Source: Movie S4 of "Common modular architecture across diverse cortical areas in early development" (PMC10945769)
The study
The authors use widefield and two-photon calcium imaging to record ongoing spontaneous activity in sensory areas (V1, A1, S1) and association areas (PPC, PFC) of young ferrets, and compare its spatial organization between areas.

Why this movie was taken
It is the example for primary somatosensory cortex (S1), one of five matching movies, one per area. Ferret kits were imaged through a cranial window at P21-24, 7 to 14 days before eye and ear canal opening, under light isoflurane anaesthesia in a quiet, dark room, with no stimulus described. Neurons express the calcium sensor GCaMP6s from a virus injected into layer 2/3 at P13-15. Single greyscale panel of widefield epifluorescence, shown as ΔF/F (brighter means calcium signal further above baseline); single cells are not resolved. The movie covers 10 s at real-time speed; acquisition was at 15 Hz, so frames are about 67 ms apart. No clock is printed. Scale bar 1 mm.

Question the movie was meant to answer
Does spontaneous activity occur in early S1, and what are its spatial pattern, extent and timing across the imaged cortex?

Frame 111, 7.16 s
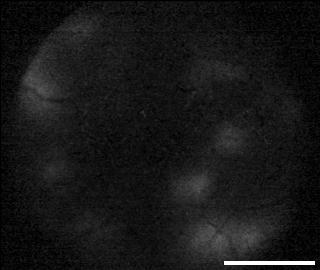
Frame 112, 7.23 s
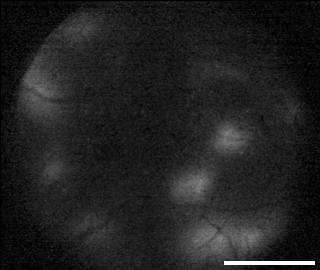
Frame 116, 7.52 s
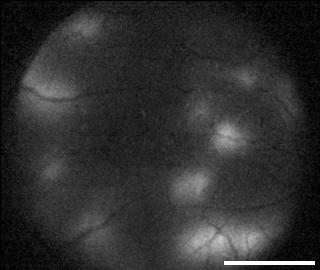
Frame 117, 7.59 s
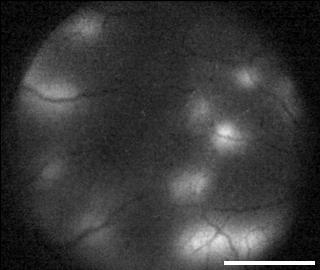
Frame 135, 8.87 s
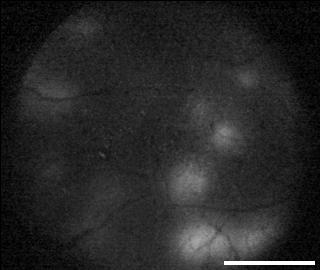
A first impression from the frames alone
Leader and follower swap between two rounds of the same event. At 7.16 s the patch nearer the pair is clearly brighter and the farther one is only emerging, matching it by 7.23 s. In the second round, from 7.52 s, the farther patch jumps first and the nearer one follows about 0.2 s later, near 7.80 s. The notes report each half but do not join them. Inference: a reversal within about 0.6 s argues against a fixed propagation direction or a fixed input latency between these sites. The site that fired first may be briefly depressed, or the two rounds may have different sources. Amplitude and latency are partly confounded by the slow sensor.

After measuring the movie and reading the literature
One patch joined the second burst late
In one recording of young ferret touch cortex, two active patches lit up almost together, and in the next burst one of them joined about 0.2 s after the other, which fits changing participation of patches better than a leader and follower trading places.

First, what failed. My claim that the two patches belonged to two exclusive bursts did not survive a decay-corrected test, and nothing here can test whether recent firing causes the delay. The evidence is one patch pair in one event of one S1 movie.

In the first round the two patches rise almost together. The near patch leads by 0.14-0.19 frame at half-rise, about 10-13 ms. Injected leads of that size are recovered, so the traces do differ, but the lead fades as they rise and part may come from camera readout. Calling this leadership goes beyond the data.

In the second round the near patch is late by two frames at half-rise and three at the deconvolved peak, roughly 0.15-0.2 s. Every tile of the near patch is later than every tile of the far patch, and both patches gain the same brightness. This half of the observation is firm.

What separates them is participation. At frames 115-117 the far patch gains 45-47 units of local contrast and the near patch 4.5-6.1. At 118-121 the near patch gains 41-43 and the far patch 13.5-17.5, against null limits near 3. The far patch is therefore still receiving input while the near patch peaks, and the near patch may have joined weakly at the start. The early growth in the near patch also resembles its later footprint. Staggered, unequal recruitment is the safe description. Two bursts and one burst with late recruitment fit about equally well.

The reader's narrower inference, that these two sites do not keep a fixed latency, is supported for this pair: the lag moved from about -0.01 to +0.15-0.2 s. The suggestion that the first site is depressed is not shown. The patches were equally strong in round one, and two left-edge patches fired first in both rounds. One patch, strong then weak, leaves site-specific depression open.

Unequal participation is common in these movies: 9 of 12 patches in S1, 12 of 13 in PFC, 18 of 20 in PPC, 19 of 19 in A1 and 26 of 26 in V1 were missing from at least one of three bursts, with windows chosen by eye and no null. The near patch's skip-then-return pattern was 1 of 12 in S1 and frequent only in V1, over longer gaps.

The source paper reports variable patterns but keeps one frame per event and shows no onset order (figures). The nearest opened paper, PMC12160389, already describes shifting modules, few linear waves and variable directions in ferret V1 at 50 Hz. What remains is a single S1 example.

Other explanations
1. One burst with late spread to near (about 40%, part of the sequence reading above). For: pairL has an increment at 119 just before near at 120; half-rise along pair-to-near is graded, 116.5 to 118.8. Against: half-rise along far-to-near is graded too, 116.6 to 118.8, and largest increments jump to one frame (120) over most of both lines, so no path is identified; blur of two fixed sources gives the same gradient. If spread over about 0.7 mm in 0.2 s, about 3.4 mm/s, slower than the 5th percentile (12 mm/s) of linear waves in ferret V1 (other area and sensor).
2. Real leader/follower reversal through depression of the first site (about 8%). For: the sign changes, near is weak then late, and L3 is strong then weak (64 v 14). Against: first lead only 10-13 ms, equal first amplitudes (101 v 103), L1 and L2 first in both rounds (110.72/110.75, 115.92/115.99). Site-specific depression is not excluded; n is too small.
3. Artefact (about 7% for the first lead as a whole, very unlikely for the 0.2 s lag). Rolling shutter could add up to about 4 ms (inference; readout mode not stated). Scatter is reduced but not removed by surround subtraction.

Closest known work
Nearest opened: PMC12160389 (ferret V1, GCaMP8m, 50 Hz, deconvolved, same laboratory). Same: active modules shift within events, 6.9% of events static, about 32% fitted by a linear wave, directions vary. Differs: V1; no test, in the parts read, of the same two modules in consecutive rounds. Left as new: one S1 example at 15 Hz with a slower sensor.
PMC10945769 (source, passages and figures opened): variable patterns, no order.
PMC7963484 (passages opened; mouse V1): amplitude correlates positively with activity over preceding minutes (r=0.44), not short-term depression.
PMC11795307 (passages opened): spatial maturation, S1 included; no onset order found in them.
PMC11109213 (abstract only) and PMC8490437 (abstract only): possible mechanisms.

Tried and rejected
Exclusive membership (near absent from the second burst, far absent from the third): my first report's claim from raw core-versus-ring increments. It fails after decay correction, and is withdrawn. The size of far's late input depends on the decay constant: 24 at 12.5 frames, 17.5 at 18, 13.5 at 24, 9.3 at 36, all above null.
Footprint test: early growth inside near correlates 0.50 with its first-round and 0.57 with its third-phase footprint; at frames 117-118 it correlates 0.80 with the third, against complete silence.
Spatial separation: far maps in the second and third phases correlate 0.85 within the patch, against separate sources there.
Whole-map correlations 0.49-0.59 show the phases share much structure.
Pixelwise onset rank correlation 0.16: not used, as pixels are not independent.
Global reversal and a general first-to-fire depression: rejected, L1 and L2 led both times.
Duplicates, splices: none. Clipping: only small numbers of pixels in frames 119-126.
Not possible here: a history test over many events, a chance rate for flips, readout correction, faster imaging.
Printed task times use 0.071 s steps; I used the stated 15 Hz.

